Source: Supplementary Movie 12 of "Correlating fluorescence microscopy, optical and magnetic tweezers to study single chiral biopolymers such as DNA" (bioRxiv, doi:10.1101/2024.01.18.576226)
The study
The authors build an instrument combining optical tweezers (to hold a bead and set force), magnetic tweezers (to rotate that bead) and fluorescence microscopy, and use it to stretch and twist single DNA molecules in vitro while imaging them. No cells are filmed.

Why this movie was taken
It applies the method to a longer molecule, full-length lambda DNA (48.5 kbp), filmed after positive (overtwisting) rotations of the magnetic bead, at about 70% fractional extension (about 0.3 pN). The DNA is stained with SYBR Gold, an intercalating dye, so intensity reflects the amount of DNA; beads are also visible. In general, anchor beads are 5 µm and fixed to the surface, and trapped magnetic beads are 3 µm; the frames do not label them, and the role of the extra small bead is not stated. Single greyscale panel, 488 nm excitation. The printed clock runs from 0 to 1785 ms over 86 frames (about 21 ms apart). Scale bar 5 µm.

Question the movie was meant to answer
How is DNA distributed along a twisted tether, and do its distribution and the tether's length change over time?

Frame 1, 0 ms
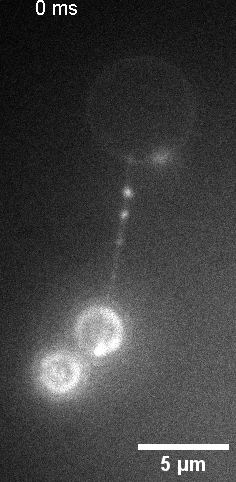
A single lambda DNA molecule (48.5 kbp, about 16.5 µm of contour without dye) is held between two beads, probably the large, dim anchor bead and the nearer of the two small, bright ones, which would be the trapped magnetic bead. When both strands are fixed at both ends, the DNA cannot swivel away added turns. Overtwisting first stores torsion in the helix; past a threshold, at low forces such as 0.4 pN, the DNA is known to buckle into plectonemes, coiled loops that exchange twist for writhe and take up length [PMC8136779]. SYBR Gold reports local DNA content, so a plectoneme should appear as a bright focus on a thin line. The dye also unwinds the helix as it intercalates [PMC8136779], which would add to positive supercoiling at fixed linking number.

The molecule already appears buckled: two compact foci sit in the half nearer the anchor and a fainter third lies just past the midpoint, while the rest is a faint, nearly straight strand. The bead-to-bead gap, roughly 8 µm, is below 70% of the bare contour, consistent with DNA stored in these foci. One frame cannot exclude knots or dye clumps. The patches on the bead surfaces are perhaps stuck DNA. The movie can now test whether the foci move, exchange DNA or change tether length.

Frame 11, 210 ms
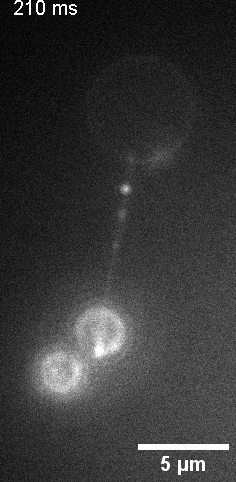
The twisted DNA holds its buckled state while the stored loops fluctuate. All three foci keep their order and remain in roughly the same places, moving only by a few tenths of a micrometre back and forth, so no plectoneme visibly travels or hops along the tether. The focus nearest the anchor changes shape within tens of milliseconds, from a round spot to one drawn out to the side and back. That fits a plectonemic arm projecting from the strand and swinging by thermal motion, and makes a rigid dye clump less likely, though a loose knot remains possible.

The middle focus ends dimmer. DNA may have passed to its neighbour, but tilting out of focus or bleaching could also explain this. The bead gap stays near 8 µm, so there is no sign of net release or uptake of stored length.

The patch on the anchor bead spreads and changes shape, so it is probably loosely attached DNA outside the stretched tether, rather than DNA stuck flat.

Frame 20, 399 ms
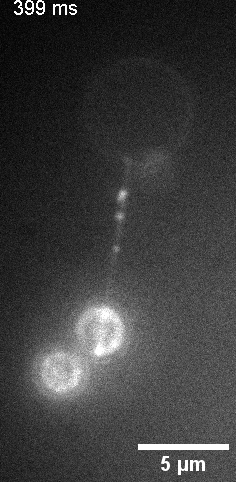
The overtwisted DNA keeps three storage sites, but how much each one shows fluctuates. The focus farthest from the anchor almost merges into the strand between about 250 and 295 ms, then returns by 378 ms as a compact, brighter spot about 0.4 µm farther from the anchor than in the first frames. Either the plectoneme shrank and regrew at a nearby site, or it slid while swinging out of focus. In other work, local sequence and curvature pin plectonemes [PMC6301789].

At 378 ms the focus nearest the anchor turns dim and broad while the farthest sharpens, as exchange would predict. By 399 ms, however, the nearest is bright and elongated again without the others fading, so defocus of a swinging loop is at least as likely for that flicker.

The middle focus has recovered, so bleaching no longer explains its earlier dimming. The bead gap stays near 8 µm, so any redistribution occurs without resolvable net length change.

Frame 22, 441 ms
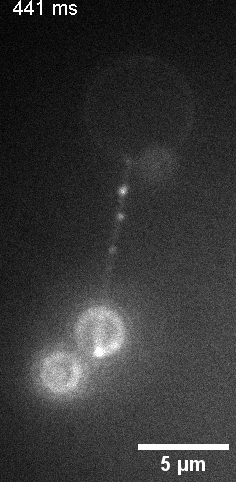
The overtwisted DNA stays in the same three-focus state, and this interval mostly shows how far a storage site can wander in about 40 ms. The focus nearest the anchor stretches along the tether, then gathers into a compact spot about 0.2 µm closer to the anchor. Its spacing from the middle focus opens from about 1.2 to 1.7 µm and falls back to about 1.4 µm, so the two fluctuate partly independently. That probably reflects a swinging plectonemic arm or short back-and-forth diffusion of its base, rather than directed travel.

The farthest focus dims and shifts sideways with its strand, without a clear gain elsewhere. The bead gap remains near 8 µm.

The loose DNA on the anchor is now a diffuse, rounded cloud nearly 2 µm wide, as expected for a relaxed coil under no tension. The trapped bead's tether-facing patch fades while its opposite patch stays, perhaps because loosely held DNA moved out of focus.

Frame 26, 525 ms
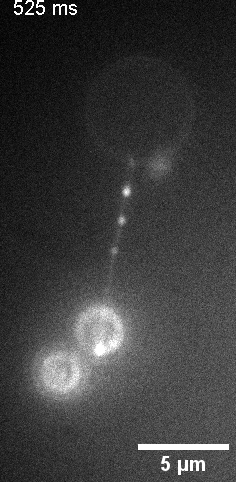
The overtwisted DNA keeps the same three storage sites, and the middle one now fluctuates most. Its focus shifts about 0.15 µm toward the trapped bead, partly returns by 504 ms, then shifts out again, while the two outer foci stay about 3.2-3.3 µm apart. This back-and-forth movement fits a plectoneme jiggling about its base, with the strand shortening on one side as it lengthens on the other. It gives no evidence of directed travel or a hop.

The middle focus is faint and broad at 462 ms, but compact and brighter by 525 ms. The farthest focus sharpens at 483 ms and then fades slightly, so some DNA exchange is possible, but swinging through focus explains this equally well. The bead gap remains near 8 µm, so no net length change is resolved.

The loose DNA on the anchor changes outline from frame to frame and ends as a smaller, brighter cloud, probably because the untensioned coil contracted or moved into focus.

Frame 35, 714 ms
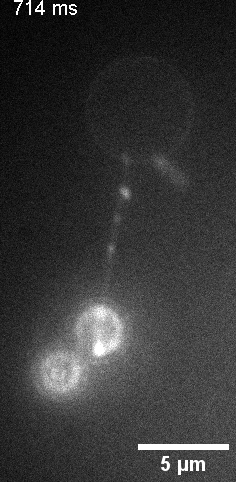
The overtwisted DNA keeps its three storage sites, but their shares have slowly changed. The middle one fades unevenly from a clear focus to a weak swelling on the strand by 714 ms. The farthest, by contrast, now holds about 2.4 times the fluorescence it had in the first 200 ms and sits about 0.45 µm farther from the anchor, while the middle holds about a quarter less. The summed signal of the three is nearly unchanged and the strand beyond the farthest focus has not brightened comparably, so some DNA has probably passed to that site over several hundred milliseconds. Individual frame-to-frame flickers are different: all three foci look soft together at 651 ms, which suggests that the strand also moves through focus. The focus nearest the anchor repeatedly broadens sideways, as a swinging plectonemic arm would. The bead gap stays near 8 µm, so no net length change accompanies the redistribution.

The loose DNA on the anchor now unfolds from a cloud into a trailing strand, about 2.4 µm long, with one end still attached. That supports a tethered, untensioned molecule. Thermal motion probably extends it; local flow is possible, although the stretched tether shifts slightly the other way.

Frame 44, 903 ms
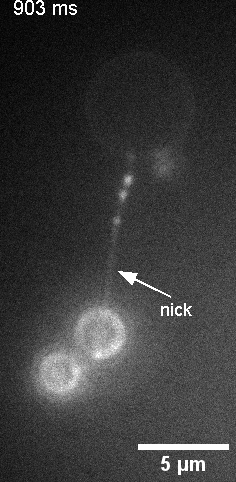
The DNA is probably losing its stored twist: from 861 ms the authors mark a nick in the strand between the farthest focus and the trapped bead. A single-strand break would let the helix swivel about the intact strand and release torsion. Dye-sensitised photodamage is a plausible cause, but the break itself cannot be resolved.

Until 840 ms the storage sites only jiggle. By 861 ms all three have moved toward the anchor, the farthest by about 0.9 µm within one frame, and they keep travelling to 903 ms. The farthest moves about 1.6 µm in all and the nearest about 0.7 µm. Foci close ranks from about 3.2 to 2.3 µm, while the strand on the nick side lengthens by nearly 2 µm. This is the first directed travel, and the site next to the nick moves most, as expected if torsional relaxation spreads from there.

The tether also starts to lengthen: after 840 ms of steadiness the beads separate by about 0.3 µm, the anchor moving away more than the trapped bead. Released length has probably lowered the tension; a force-following stage could then carry the anchor off. The foci persist, so unwinding is incomplete. The trapped bead's bright patch dims abruptly at 861 ms, so a partial release at that bead, freeing the helix to turn, is an alternative to a nick.

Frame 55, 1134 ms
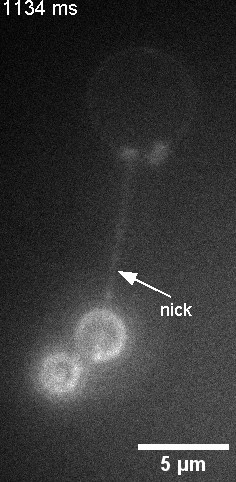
The DNA now loses its plectonemes one after another, starting with the one next to the marked nick, as expected if relaxation spreads from there. By 924 ms the farthest focus has gone, leaving two close to the anchor. These overlap at 945 ms, separate again at 966 ms and are one elongated focus by 987 ms. That focus reaches the anchor attachment at 1008 ms and fades by about 1050 ms, leaving an unbroken strand without foci. This loss argues against the tight knots or dye clumps considered earlier; in other work too, such foci vanish when supercoiled DNA is nicked by light [PMC6301789].

The tether lengthens by about a further 0.45 µm, reaching about 8.8 µm by 1050 ms and then holding. The anchor accounts for most of the separation, with the trapped bead also shifting outward, so tension has probably fallen.

The middle of the strand does not brighten, so the stored DNA has not simply spread evenly along it. The spot at the anchor attachment, faint since the start, roughly doubles as the foci arrive, and the strand beside the trapped bead brightens somewhat. Part of the DNA was therefore probably swept to the anchor, perhaps as residual loops; bleaching and defocus limit this budget. The intact span shows the molecule has not fully broken.

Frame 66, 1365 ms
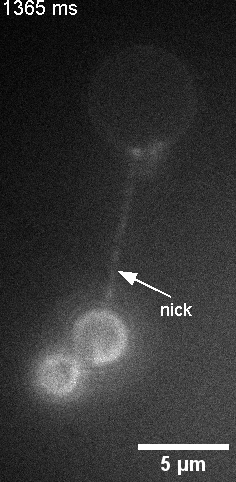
The DNA now stays in its relaxed state: no plectoneme re-forms anywhere along the strand for about 230 ms, whereas three foci persisted for over 800 ms before the change. That is what a nick predicts, because a helix free to swivel about its intact strand cannot hold torsion. The unbroken span still links the beads. Most of the length gain was complete by 1050 ms, but the beads keep creeping apart by about another 0.2 µm, and the trapped bead's outline widens slowly, so part of this is probably bead or stage movement.

The strand keeps about the same width and brightness through the interval, apart from brief softening as it moves through focus, so no slack or regained storage is evident.

The spot at the anchor end was present before the plectonemes arrived there, so it includes attached DNA. It stays brighter than before their loss but is fading, as slowly loosening residual loops would be, although bleaching or defocus could contribute. The neighbouring loose coil folds against it around 1260–1281 ms, then spreads again. The strand's anchor end sits about 0.3 µm closer to the coil by 1365 ms, perhaps because its attachment is flexible.

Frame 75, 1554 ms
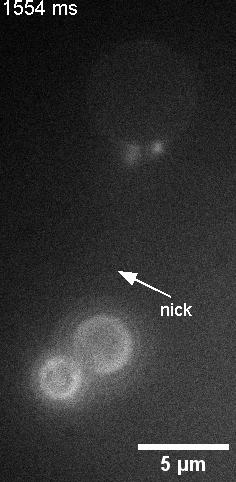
The DNA tether now breaks, or lets go of the trapped bead, and relaxes as an untensioned coil on the anchor. It still spans the gap at 1428 ms; by 1449 ms its free end lies about 6 µm from the anchor, just on the anchor side of the marked nick. The end recoils steadily at roughly 50 µm/s: the strand is about 5 µm long at 1470 ms, 4 µm at 1491 ms, 3 µm at 1512 ms and a blob of about 1 µm by 1554 ms. At 1449 ms only the free end has brightened into a bulb while the strand behind it is unchanged, and brightening then extends toward the anchor, as expected if entropic recoil gathers DNA from the slack free end inward.

At this speed, recoil from the trapped bead would not have come so far in one frame, so a cut near the marked nick fits better, for instance dye-sensitised damage to the second strand there. A faster first moment after detachment cannot be excluded. The strand beside the trapped bead vanishes in the same frame, so any short remnant is hidden by bead glow. Both beads move apart after the break, the trapped bead by about 0.3 µm and the anchor by about 0.2 µm, consistent with lost tether tension.

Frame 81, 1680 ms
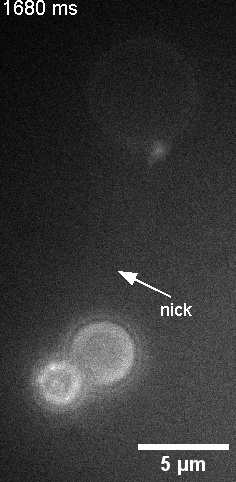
The broken DNA stays on the anchor as untensioned coil, and no strand re-forms across the gap. Of the two DNA masses at 1554 ms, the broader, dimmer one remains at 1575 ms but shrinks to a faint trace along the bead edge by 1596 ms, then is no longer distinct. Total DNA signal at the anchor drops by about a third at that moment and does not return, so the mass did not simply fold onto its neighbour. It may have detached or swung out of focus around the curved bead. Tether and loose coil can therefore no longer be told apart with confidence.

The surviving mass changes shape between frames, bending, stretching to about 1 µm by 1659 ms, then softening. That fits a pinned coil exploring conformations thermally, without stored twist.

The trapped bead drifts about another 0.5 µm from the anchor, gradually, while its outline widens and gains rings, so it also moves axially, continuing a slower widening that began as the tether relaxed. Its small companion shifts only about half as far. Lost tether tension could contribute through slow settling in a weak trap, but trap or magnet adjustment is possible.

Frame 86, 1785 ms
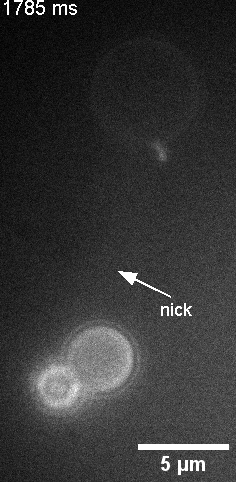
The broken DNA remains a relaxed, untensioned coil held by one end on the anchor, and thermal motion keeps reshaping it. Within about 100 ms it lies slantwise near the bead edge, gathers into a compact spot at its outer end by 1722 ms, bends, and finishes as a short rod of about 1 µm pointing to the other side of its attachment. This swing about a fixed base supports a pinned chain, not a clump stuck flat. A free lambda molecule is known to coil to roughly this size, but dimming and defocus prevent judging how much of the molecule remains.

No strand or twisted focus reappears, so the loss of the tether is lasting. The trapped bead moves about another 0.2 µm from the anchor and its small companion about half as far. Their projected spacing has shrunk from about 3.1 to 2.8 µm since the start, which fits two touching 3 µm beads tilting out of the image plane as the trapped one shifts axially. This slow drift fits settling without tether tension, though trap movement remains possible.

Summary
A lambda DNA molecule fixed at both ends cannot swivel away added turns. When overtwisted at low force, it is known to buckle into plectonemes that store turns and length. From 0 to 840 ms the DNA kept three SYBR Gold foci, probably plectonemes: two in the half nearer the anchor and one just past the midpoint. They jiggled and flickered without hopping, while the farthest slowly gained DNA signal and sat about 0.5 µm farther out. At 861 ms, when the authors mark a nick on the trapped-bead side, all three began to move toward the anchor. The farthest was gone by 924 ms, the other two merged by 987 ms, and the last faded at the anchor by about 1050 ms. A strand without foci then persisted, as expected once torsion escapes. Between 1428 and 1449 ms the tether broke or detached, and by 1554 ms it had recoiled to the anchor at about 50 µm/s. DNA kept fluctuating there until 1785 ms, although a third of the signal vanished at 1596 ms.

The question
The movie answers this largely. The overtwisted tether held DNA in three foci along a thin strand (0, 441 ms), with a slow shift of DNA toward the farthest one. They were lost in sequence from the nick side, leaving a strand without foci (1365 ms). The tether span stayed at 8.1 µm within about 0.1 µm while the foci persisted, then rose to about 8.8 µm by 1050 ms, starting with the first movement of the foci. The anchor did most of the moving, so a stage responding to falling tension may have set the final span; without force or stage records, the gain cannot be converted into released plectonemic DNA. Mid-strand brightness did not rise, while the anchor attachment spot doubled, so some DNA was probably swept to that end. The nick is inferred from the loss of foci, not resolved. At 1785 ms no tether remains.

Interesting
1. Three foci stayed near the same sites for over 800 ms, yet the farthest gained about 2.5-fold in signal while the middle lost about a quarter. Sequence, curvature or dye-rich regions may pin plectonemes while turns and DNA pass slowly between them. Moderately confident of the redistribution, low on its cause. Test: repeat with many oriented molecules and rearranged sequences, mapping where foci sit and how much each holds.

2. After the presumed nick, the foci moved away from it and disappeared in order of distance from it. The strand on the anchor side also shortened by a few tenths of a micrometre before the first focus vanished, so the foci travelled as well as unwound. Torsion may relax outward from the break, or tension changes may pull them. Confident of the order, low on mechanism. Test: place a nickase site at either end and see whether the direction reverses.

3. The tether was lost about 0.57-0.61 s after the foci first moved, with its free end first seen close to the marked nick. Dye-sensitised damage may have cut the second strand there, but bead detachment is possible. Low to moderate confidence. Test: vary laser power, dye and oxygen scavenger, and label the bead-side end to find remnants.

